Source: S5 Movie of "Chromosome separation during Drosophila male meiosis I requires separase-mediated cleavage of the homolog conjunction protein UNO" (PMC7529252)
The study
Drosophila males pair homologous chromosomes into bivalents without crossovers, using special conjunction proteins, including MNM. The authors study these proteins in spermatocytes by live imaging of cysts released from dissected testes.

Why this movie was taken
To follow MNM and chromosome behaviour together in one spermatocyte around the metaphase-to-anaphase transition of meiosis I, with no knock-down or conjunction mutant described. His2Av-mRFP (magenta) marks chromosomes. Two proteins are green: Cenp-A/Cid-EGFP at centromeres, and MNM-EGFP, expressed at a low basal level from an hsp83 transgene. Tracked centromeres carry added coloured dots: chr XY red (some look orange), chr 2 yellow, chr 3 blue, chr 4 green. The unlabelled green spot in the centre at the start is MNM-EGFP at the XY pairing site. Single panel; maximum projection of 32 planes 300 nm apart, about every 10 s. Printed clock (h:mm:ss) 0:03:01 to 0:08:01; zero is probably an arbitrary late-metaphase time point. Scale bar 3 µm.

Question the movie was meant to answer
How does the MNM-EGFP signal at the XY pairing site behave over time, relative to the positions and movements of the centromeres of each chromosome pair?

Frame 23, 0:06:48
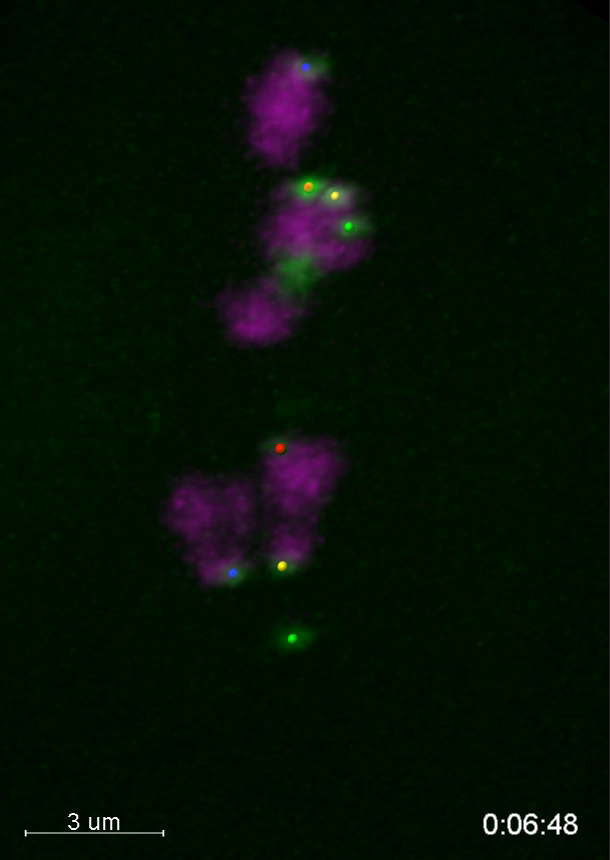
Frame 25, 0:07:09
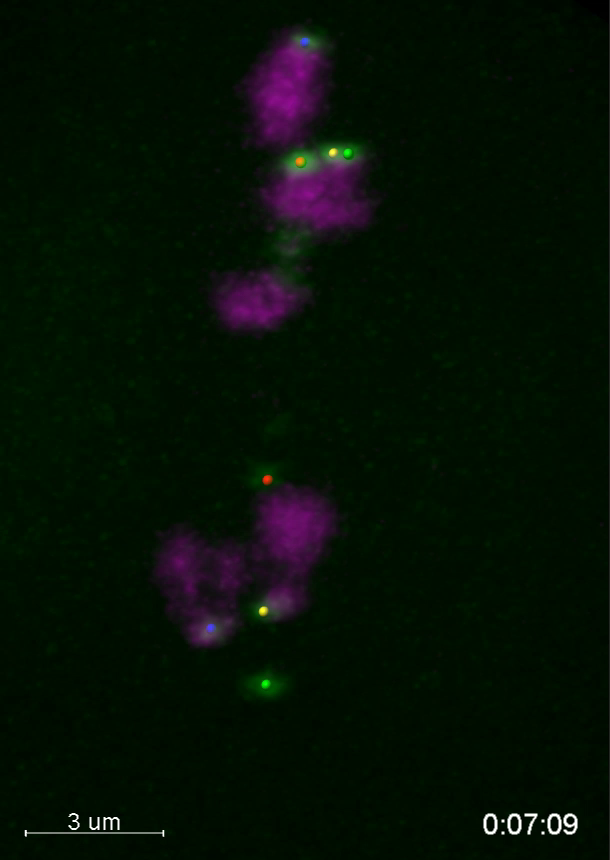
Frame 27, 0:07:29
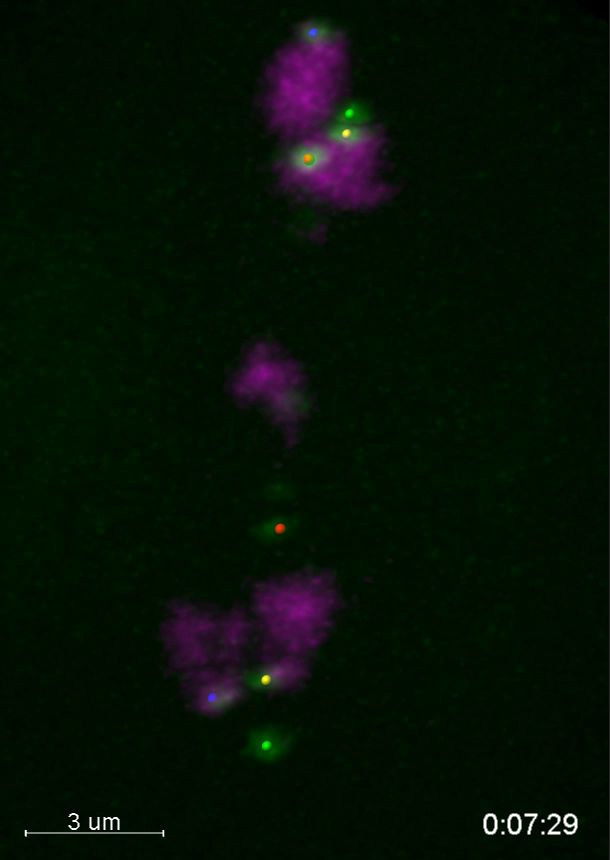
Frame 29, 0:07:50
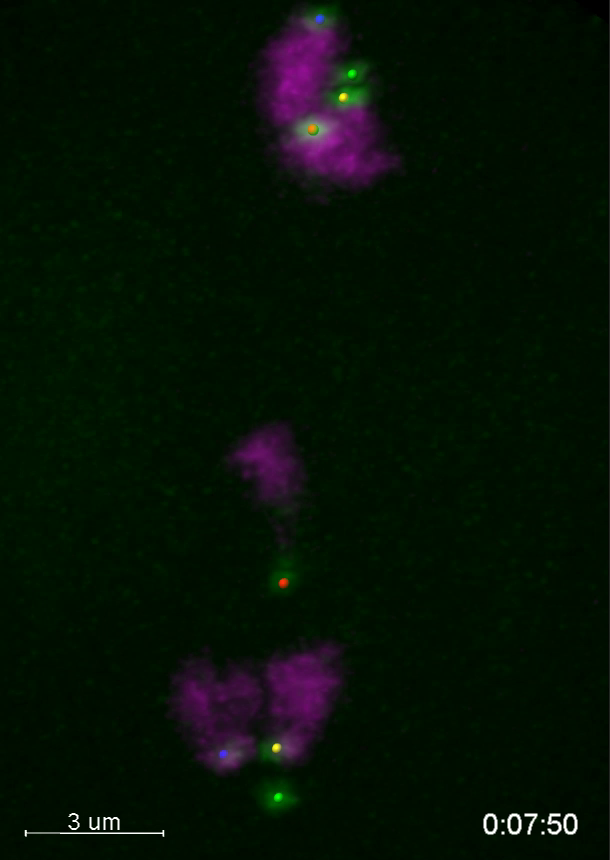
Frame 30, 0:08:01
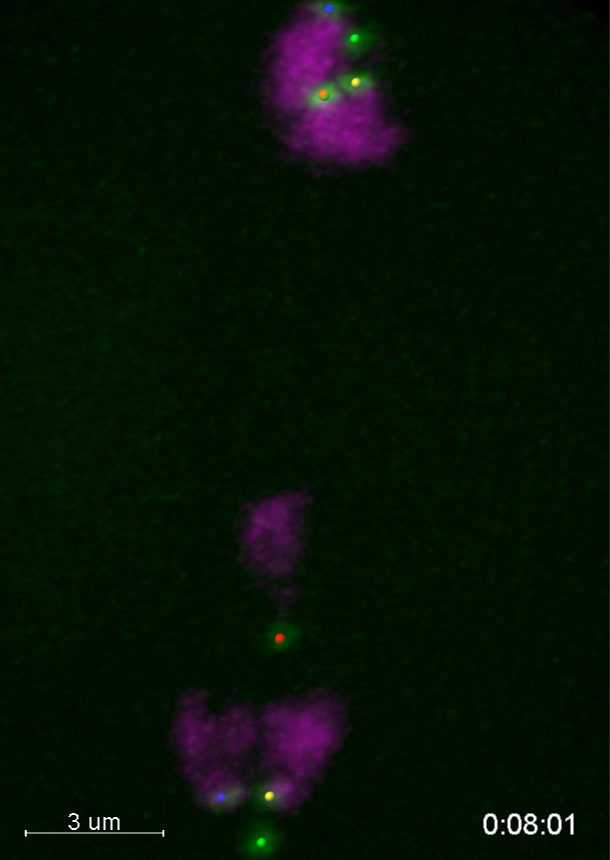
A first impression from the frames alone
MNM residue moves from the trailing side of the lobe to its centromere-facing side at release, as if the lobe is a passive arm beyond the pairing site. In frames 24-25 the MNM strands join the lobe on the side facing the set it trails. In frame 26 the residue lies along the lobe's flank. In frames 27-28 it sits on the tail pointing toward the lobe's own centromere, and in frame 29 a thin His2Av thread runs in that direction. If the residue is the same material throughout, the load path ran from centromere through a thin chromatin strand to the MNM site, with the bulk of the chromosome hanging beyond it. The released pairing site then swings round and leads the lobe. That layout fits an acrocentric X, whose rDNA lies in proximal heterochromatin with the large euchromatic arm distal to it. The lagging chromosome is therefore tentatively X. The notes describe recoil but not this change of side or what it says about chromosome identity.

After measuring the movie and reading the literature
X chromosome's pairing site swings round at release
In the one fly cell filmed, when the X and Y chromosomes let go of each other the glue remnant on the X moved past the bulk of the X and ended up leading it toward the pole, as expected if the main X arm hangs beyond the glue site.

Male fruit flies hold X and Y together by conjunction proteins, including MNM, at the ribosomal DNA. The first reader saw that, as the two separate, an MNM remnant on the lagging chromatin lobe moves to the side facing the lobe's own centromere, and proposed that the lobe is the X arm hanging passively beyond the pairing site. Depth, chromosome-specific labels and further cells, which would test this properly, are not available: this is one event in one cell, in projection.

The movement is real. Along the line from lobe to centromere, the remnant goes from -0.89 µm in frame 23 through -0.09 in frame 26 to +1.08 in frame 29. It stands above matched background through frame 29 and fades smoothly, as one decaying patch would. Images agree.

The order of events suits a released spring. To frame 25 the remnant barely moves while its distance to the centromere stretches to 4.29 µm. It then jumps 0.85 and 1.80 µm, more than lobe or centromere, and the distance falls to 1.90 µm by frame 28. A His2Av tail then points at the centromere. Some measurements go the other way. No His2Av strand is detectable before release, the lobe already moves 0.43 µm before the remnant passes it, and the lobe itself turns. Only a faint green spot of unknown identity, on the centromere-remnant line in six of six frames, supports the load path. So the turn is seen, while recoil and the passivity of the arm are inferred.

Chromosome identity is firmer. An earlier paper from this laboratory reports that Y has higher Cid-EGFP and very low His2Av-mRFP, and that X His2Av lies mainly in the distal euchromatic arm. Here the upper sex centromere is 3.0-4.2 times brighter than the lower in five sampled frames. The upper autosomal centromeres are also somewhat brighter for chromosomes 2 and 3, but by no more than twofold. The dim centromere leads the bright lobe, so the laggard is most likely X. The red and orange dots may encode the same assignment (inference).

The source paper reports the lag and plots MNM loss and centromere distance; its S7 figure shows the lobe but not the remnant's turn. The layout and an anaphase view of the X arm are published, and MNM stretching was described in 2019. What is left as new is one mechanical detail that follows from known anatomy. None of the four other movies opened could test it.

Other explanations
1. Lobe is the Y (about 0.05). For: no X or Y label in this movie. Against: the dim sex centromere leads a bright His2Av lobe (criteria).
2. Projection effect, residue above or below the lobe (about 0.12). For: z is lost. Against: near-steady one-way turn, and the tail points to the centromere afterwards.
3. Channel timing offset during fast motion (below 0.05). For: lobe moves up to 1.5 µm per frame and the channel order is unknown to me; not tested. Against: the side change totals about 2 µm, begins while the lobe is slow, and the His2Av tail alone points to the centromere.
4. Two different EGFP patches, one lost and one gained (about 0.07). For: fading signal, 10 s sampling, largest jump 1.8 µm. Against: smooth intensity series, one patch at the lobe per frame.
5. Lobe rotation or drag by the spindle, with little elastic recoil (about 0.3 as main cause). For: lobe orientation changes and the lobe moves in f26. Against: centromere-residue distance falls from 4.29 to 1.90 µm, with the residue outrunning the centromere.

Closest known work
Nearest: PMC5957430 (opened at keyword passages; its S1 Text, figures and movies not seen). Same lab and cell type. It gives the XY layout (rDNA pairing sites, X His2Av mainly in the distal euchromatic arm, Y low in His2Av with higher Cid) and a movie highlighting the X euchromatic portion in anaphase. Left as new: the turn of the MNM residue from the far to the near side of the X arm, in one cell.
PMC6538143 (opened at keyword passages): stretching of overexpressed MNM-EGFP between separating X and Y, and their slight lag. Differs: no post-release residue geometry in the passages read.
PMC9767379 and PMC9359577 (opened at keyword passages): rDNA pairing site in centromere-proximal heterochromatin. Differs: no residue geometry in the passages read.
PMC4847790 (opened at keyword passages): separase-dependent release, stretched XY bridges after depletion. Differs likewise.
PMC7405647 and PMC10435969 (not opened): crane-fly telomere tethers, a different linkage.

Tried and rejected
A global threshold for EGFP spots picked up too much speckle, so hand-placed windows with matched background boxes were used. A His2Av line profile before release found no strand (f25-26), while the same profile finds the visible tail in f29-30; this counts against seeing the load path, though very thin or His2Av-poor chromatin is not excluded. Frame 24 was unusable because neighbouring chromatin overlaps. The faint EGFP spot could be pairing protein, centromere signal or other material; its identity was not tested. Lobe signal as an X/Y test was measured but not used, since projections are not summed volumes. The same test on the Y side was not made: the Y carries little His2Av and the upper residue sits beside autosomal chromatin. Other movies failed for lack of centromere labels and time resolution.

